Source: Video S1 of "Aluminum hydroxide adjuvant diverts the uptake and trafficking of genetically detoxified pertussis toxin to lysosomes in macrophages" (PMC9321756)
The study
The authors work with aluminum hydroxide (AlOOH), a vaccine adjuvant made of microparticles of very uneven size, and a vaccine antigen, genetically detoxified pertussis toxin. They use two macrophage-like cell lines, mouse RAW 264.7 and human U-937, to study how cells interact with the adjuvant and where adjuvant and antigen go inside cells.

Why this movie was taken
It is part of the first, basic description of cells meeting antigen-free adjuvant. RAW 264.7 cells (label at lower left) were incubated with unlabeled AlOOH for 5 min at 37 °C before imaging under culture conditions. No inhibitor, antigen or fluorescent marker is used. It is a single brightfield panel in greyscale, so nothing is colour coded; particles and cells are told apart by shape and contrast only. Arrows added by the authors point to particles they chose to highlight. One image every 35 s, shown at 5 frames per second; the printed clock (h:min:s) runs from 00:00:00 to about 01:00:01. Scale bar 10 µm.

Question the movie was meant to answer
How do the macrophages and their surfaces behave around AlOOH particles over about an hour, and what happens to the particles?

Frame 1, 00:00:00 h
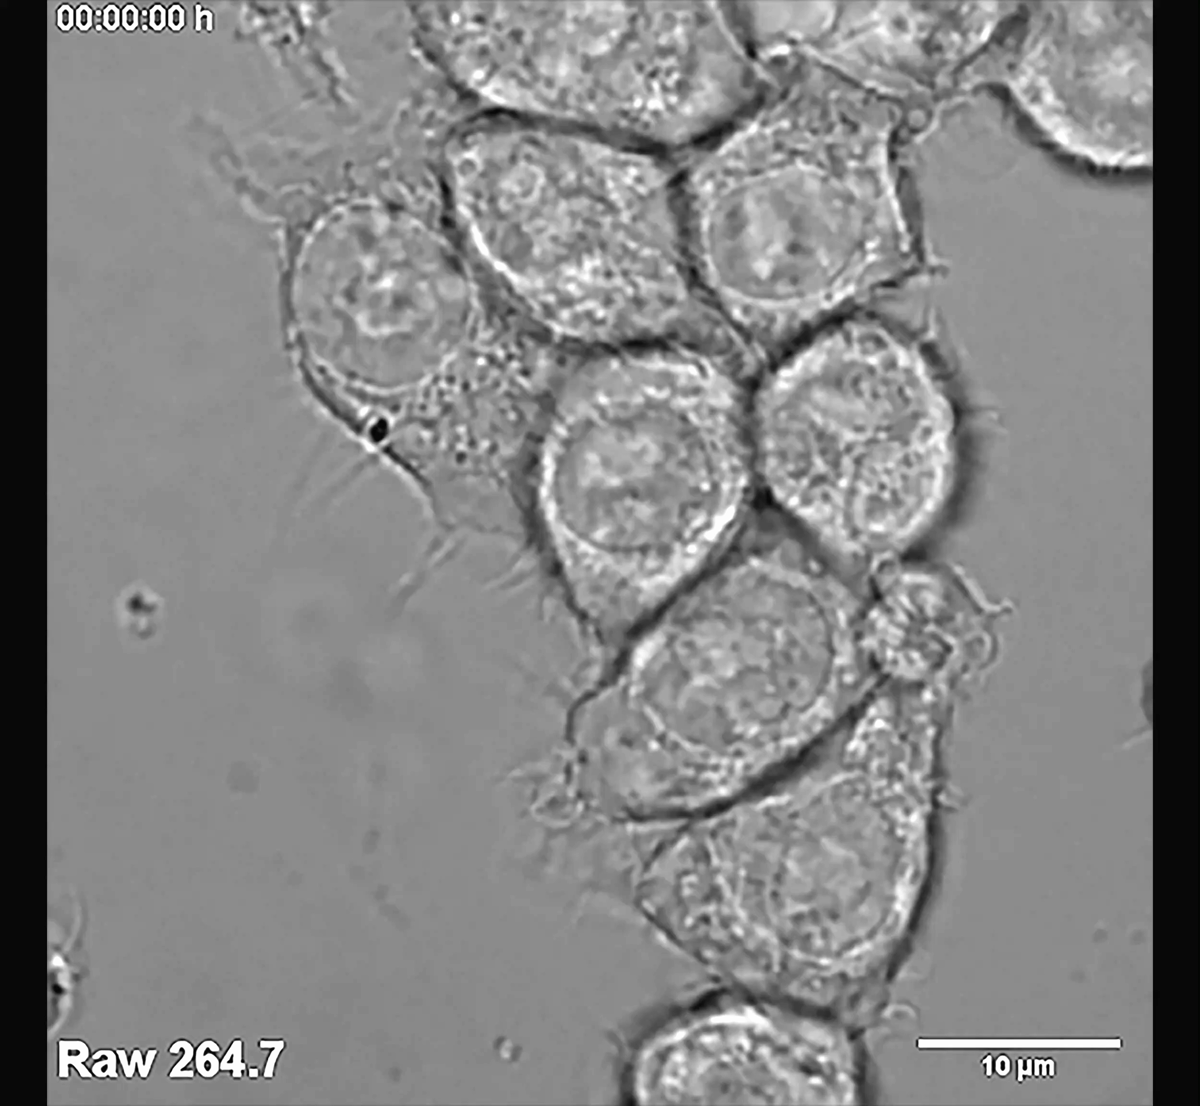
RAW 264.7 cells are mouse macrophage-like cells that sample their surroundings with an actin-driven surface. In macrophages generally, filopodia and ruffles catch particles, membrane folds around them, actin closes the cup, and the resulting phagosome or macropinosome moves inward to fuse with endosomes and lysosomes. AlOOH adds a twist: its particles range from submicrometre grains to aggregates of several micrometres, so one cell may have to use different uptake routes, or merely hold large pieces at its surface. With no antigen or inhibitor present, the movie probes this basic encounter.

After 5 min of exposure, the macrophages look healthy and adherent, packed in a cluster with large, intact nuclei and granular, organelle-rich cytoplasm. Their free edges are already exploring: thin filopodia or retraction fibres extend from the leftmost cell, and curled ruffles or loops project where cells face open medium. A dense body about 1 µm across sits at the leftmost cell's margin and is probably bound AlOOH, while a slightly larger clump lies free in the medium, beyond the cells' reach. Contrast alone cannot separate small internalized particles from native granules, and one frame cannot show whether the marginal body is outside, half-wrapped or already inside; its later movement should help tell.

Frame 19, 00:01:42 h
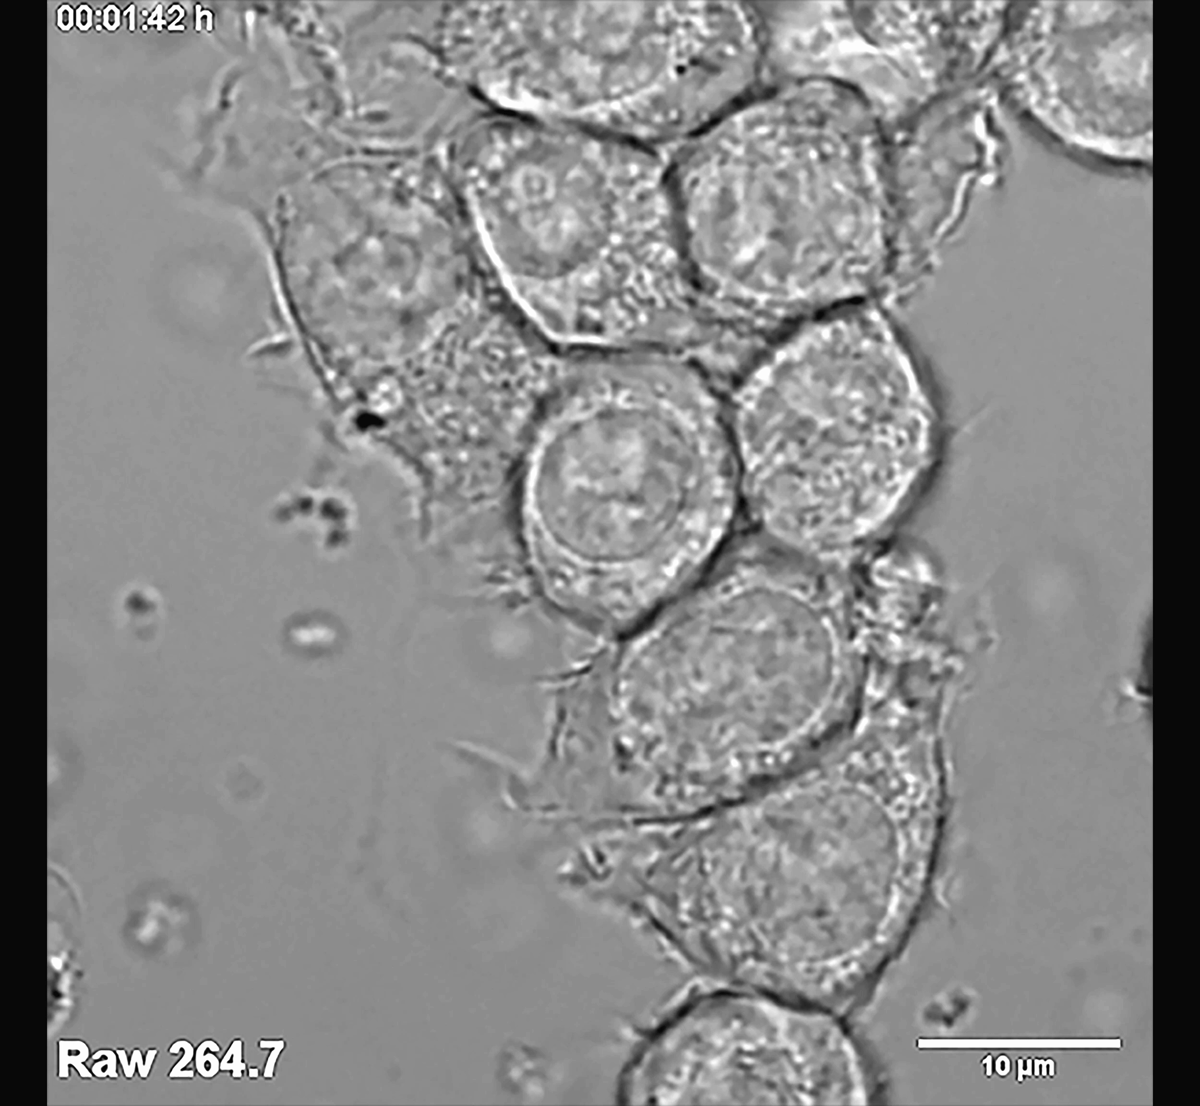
The macrophages are remodelling their surfaces far faster than they are moving, as expected of actin pushing out and folding membrane. Within 102 s, the cell at the upper right of the cluster rounds off its angular edge while a thin, curled ruffle opens into a sheet beside it, springing from the junction with the cells above rather than clearly from this cell. Lower down, another cell throws out a looping fold toward the open medium, which by now has given way to a flatter sheet with pointed extensions. The leftmost cell also spreads a lamella away from its nucleus. Since these ruffles form where no particle is visibly touching, they are probably constitutive sampling, which in macrophages can also close into macropinosomes without any added stimulus (PMC4823870).

The dense body stays at the leftmost cell's margin, shifting by less than 1 µm, which favours firm attachment but does not show engulfment. New clumps come into focus in the medium, probably AlOOH still settling; one has lain a few micrometres from that cell since 00:01:08, not visibly captured.

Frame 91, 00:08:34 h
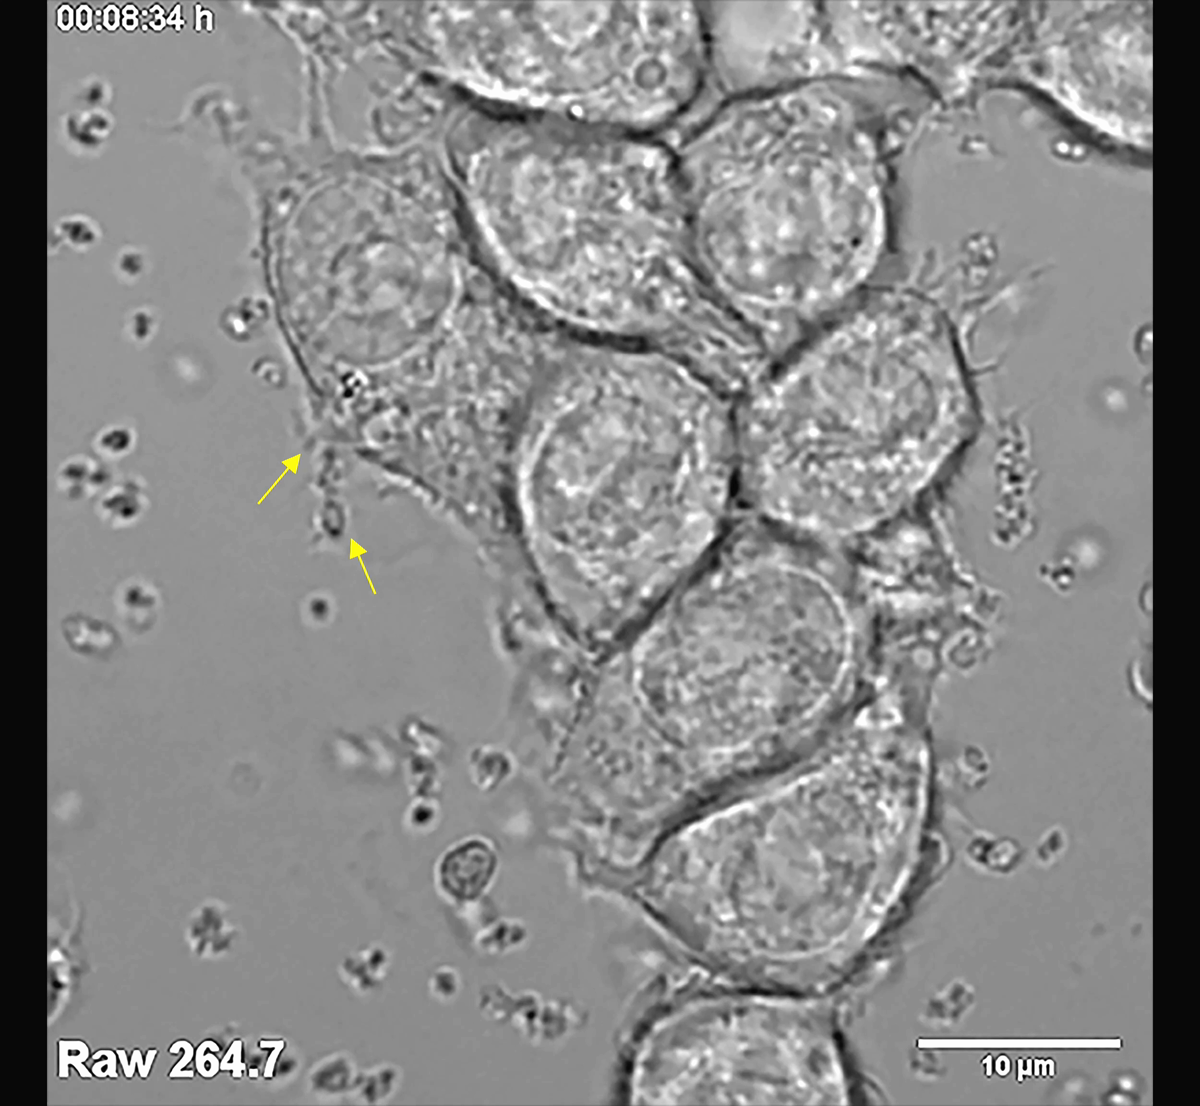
The macrophages have gone from exploring empty medium to handling AlOOH, as aggregates have settled around the cluster over these seven minutes. The leftmost cell repeatedly throws out and withdraws ruffles and curved processes at its free edge. At 00:07:25 a looping process touches the small cluster the authors point out, which had lain still nearby for minutes. Within 35 s the touched grains slide 2–3 µm to the cell edge, while the cluster's outer grain stays behind, so that by 00:08:34 a short chain bridges the margin and the medium. The process probably bound the near grains and retracted, reeling them in; the outer grain seems more firmly held by the substrate. No enclosure is visible yet.

The same cell's dense body now lies roughly 1–2 µm inside the outline, after lamellae briefly spread past it. That fits early uptake, although a particle lying on the upper surface would look the same. Contact alone does not bring capture: at the opposite edge filopodia have touched a long aggregate since about 00:04:00 without moving it. Meanwhile, the upper-right sheet has largely retracted, so the ruffles there are short-lived.

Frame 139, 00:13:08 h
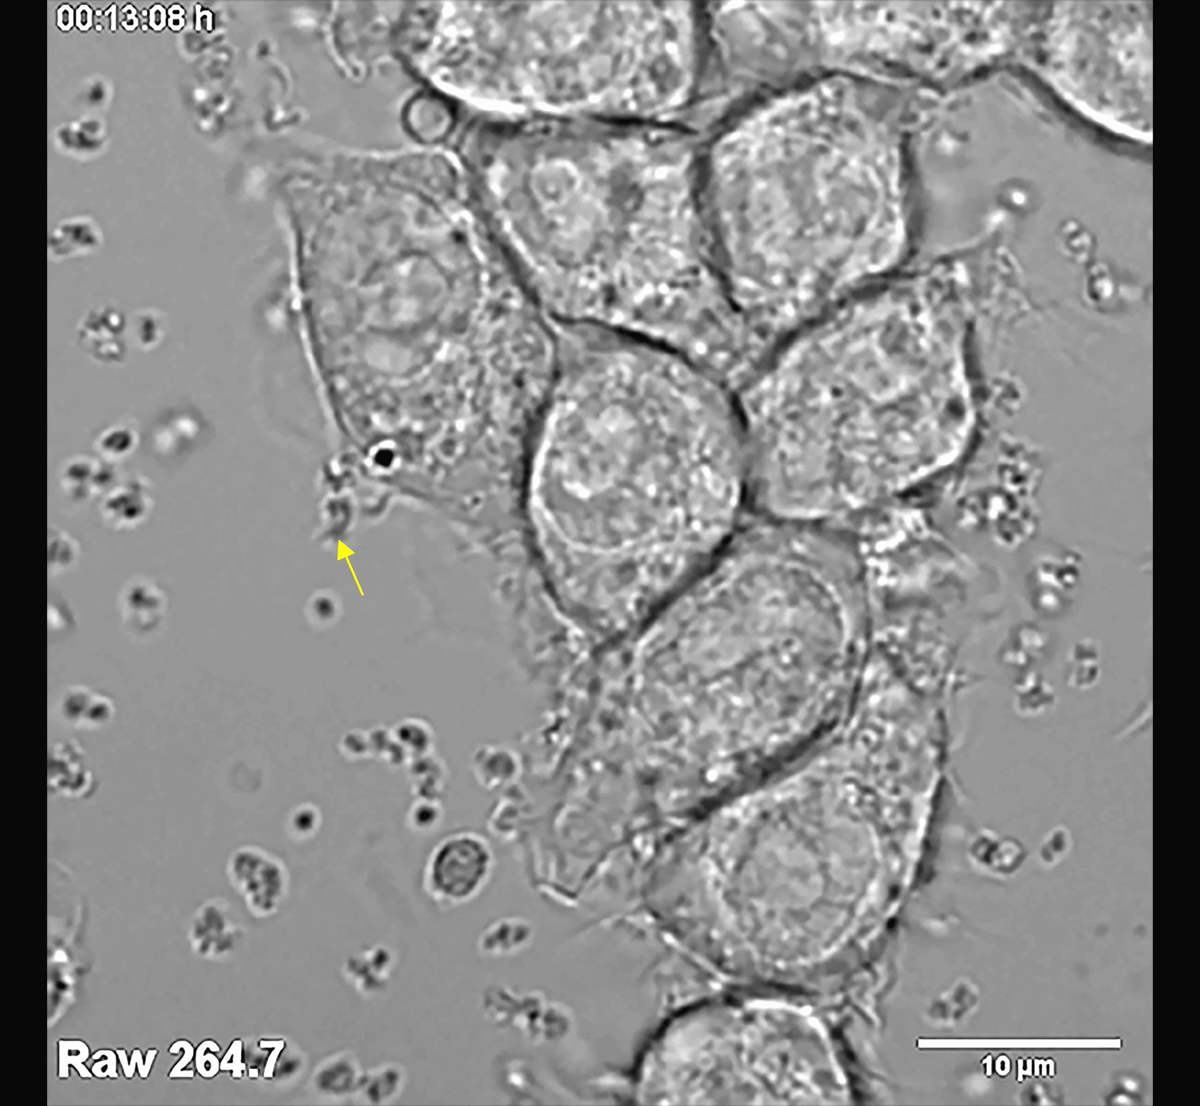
The leftmost macrophage is now bringing its edge to the grain that it did not reel in. The outer arrowed AlOOH grain has hardly moved in 4.5 min, while the cell's lower corner has advanced until it nearly reaches the grain, and the grains drawn in earlier lie at the margin itself. The substrate may be holding the outer grain too firmly for a thin tether. In J774 macrophages, filopodia alone likewise could not lift surface-bound bacteria, and a lamellipodium pushed underneath them instead (PMC3791455). Around 00:09:43 a long curled fold swept out past the chain, but it soon withdrew without visibly enclosing it, so contact with a ruffle is not yet uptake.

The same cell's dense body has slid about 4 µm toward this corner, away from the nucleus. That weakens my earlier reading of early uptake, since inward phagosome transport should take it the other way; it may be riding on the surface or moving with peripheral cytoplasm.

The lower cells ruffled vigorously until about 00:12:00, then one settled into a flat, pointed sheet. Along the opposite edge, aggregates now crowd the filopodia-bearing cell but still appear to be outside.

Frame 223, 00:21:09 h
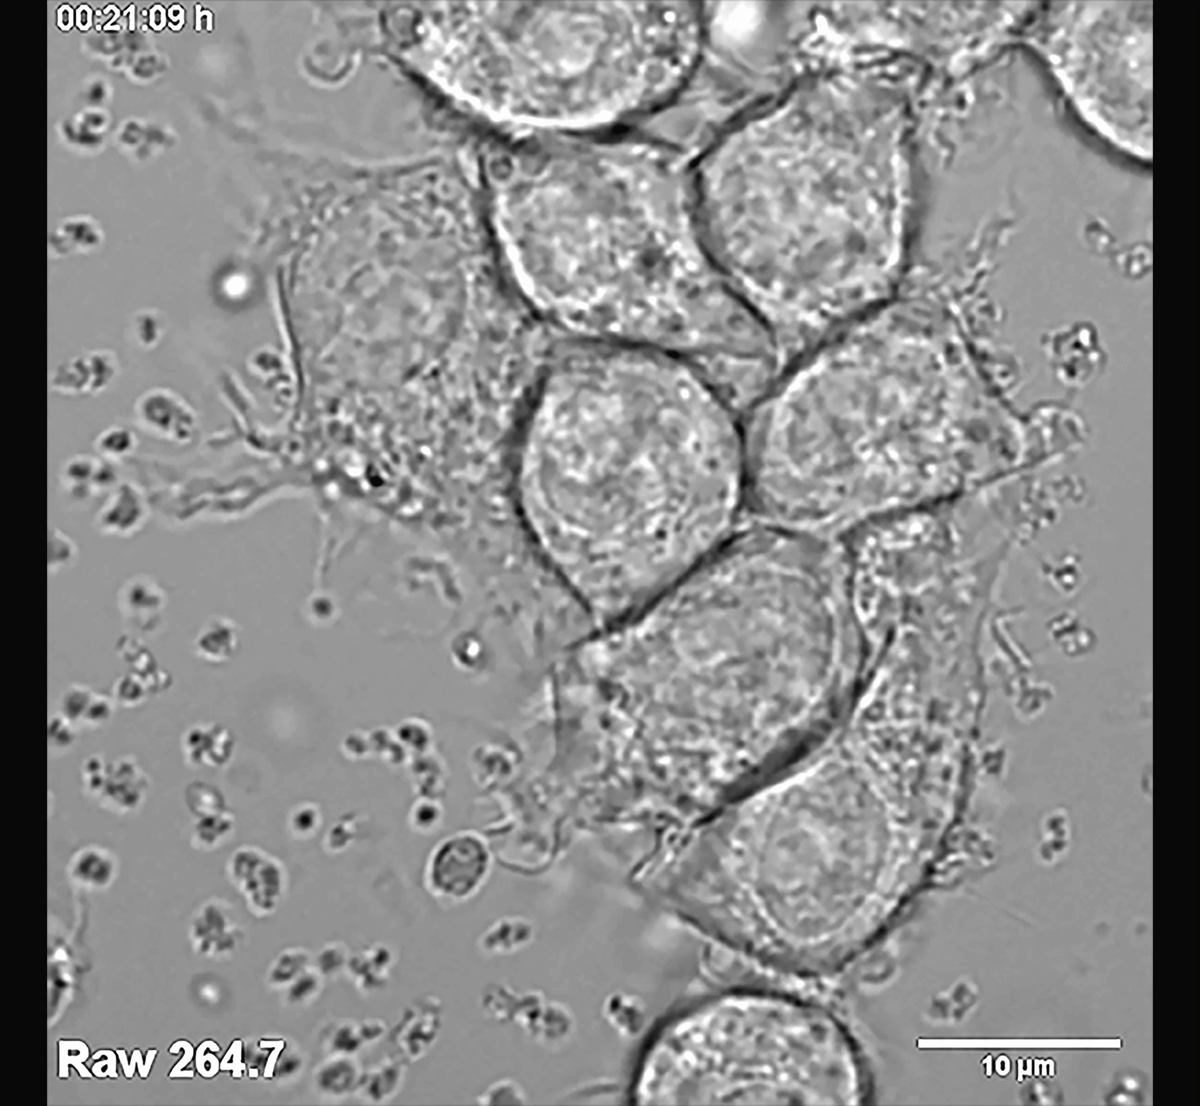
The leftmost macrophage has probably taken in the arrowed AlOOH chain, the best candidate for uptake so far. At 00:14:51 membrane spreads over it, and by 00:16:00 no chain remains outside; a ringed compartment of nearly 2 µm lies just inside that corner instead. This could be a new phagosome or macropinosome holding AlOOH, though a lamella covering the chain would look similar, and closure is not resolved. Refractile granules and pale vesicles then crowd the corner.

The same cell meanwhile reaches for more. A faint strand extends about 10 µm to stationary aggregates by 00:16:00, thickens by 00:17:43 and becomes a folded protrusion by 00:21:09, while another thin strand touches a small particle that has not moved. The flatter cell body suggests spreading as well as extension. Its dense body drifted further outward until about 00:18:17, then moved back toward the nucleus, so its position still does not prove internalization.

On the opposite edge, filopodia work over the long aggregate. Its upper half merges with the cell's pointed tip between about 00:17:43 and 00:19:26, leaving a stationary remnant of about 2 µm, so part of it was probably taken or pulled away. A lower cell's looping fold touches a 3 µm oval body without displacing it.

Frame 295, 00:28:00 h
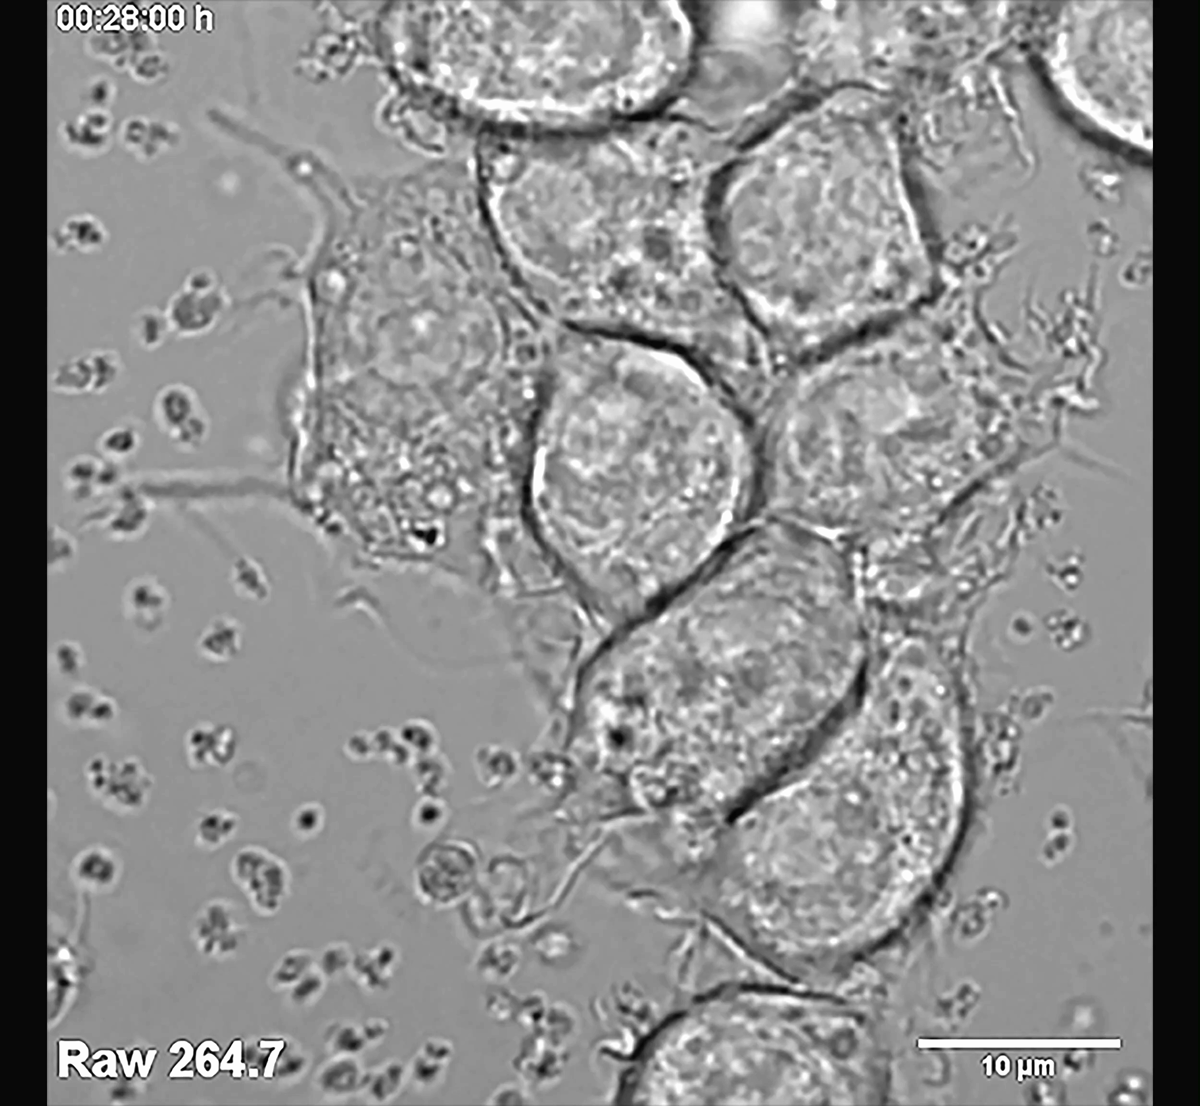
The macrophages are now working on AlOOH at many sites at once, and one small particle is lost to them. Thin processes from the leftmost cell reach the fixed particle its strand had touched from about 00:24:34. A forked fold lies against it by 00:25:43 and covers the site at 00:26:17; at 00:26:52 the substrate there is bare and a dark grain sits at the cell margin. A tether followed by a fold probably captured it, though closure is not resolved. The same cell's folded protrusion narrows into a straight process nearly 10 µm long whose tip stays among the far aggregates. They have barely moved, so the process is probably stretched between the cell and fixed particles. The dense body shifts quickly by 00:22:17 and afterwards stays near the lower margin, still not visibly delivered toward the nucleus.

On the opposite edge, branching processes grip and tangle around the large aggregate that a thin strand had touched since about 00:16:34.

A lower cell sends out a sheet by 00:25:43, then a long, looping process beside the 3 µm oval body, which shifts about 0.5 µm away from the cell. At 00:28:00 that body looks paler and ringed, possibly a fold closing around it, though a focus change could do the same.

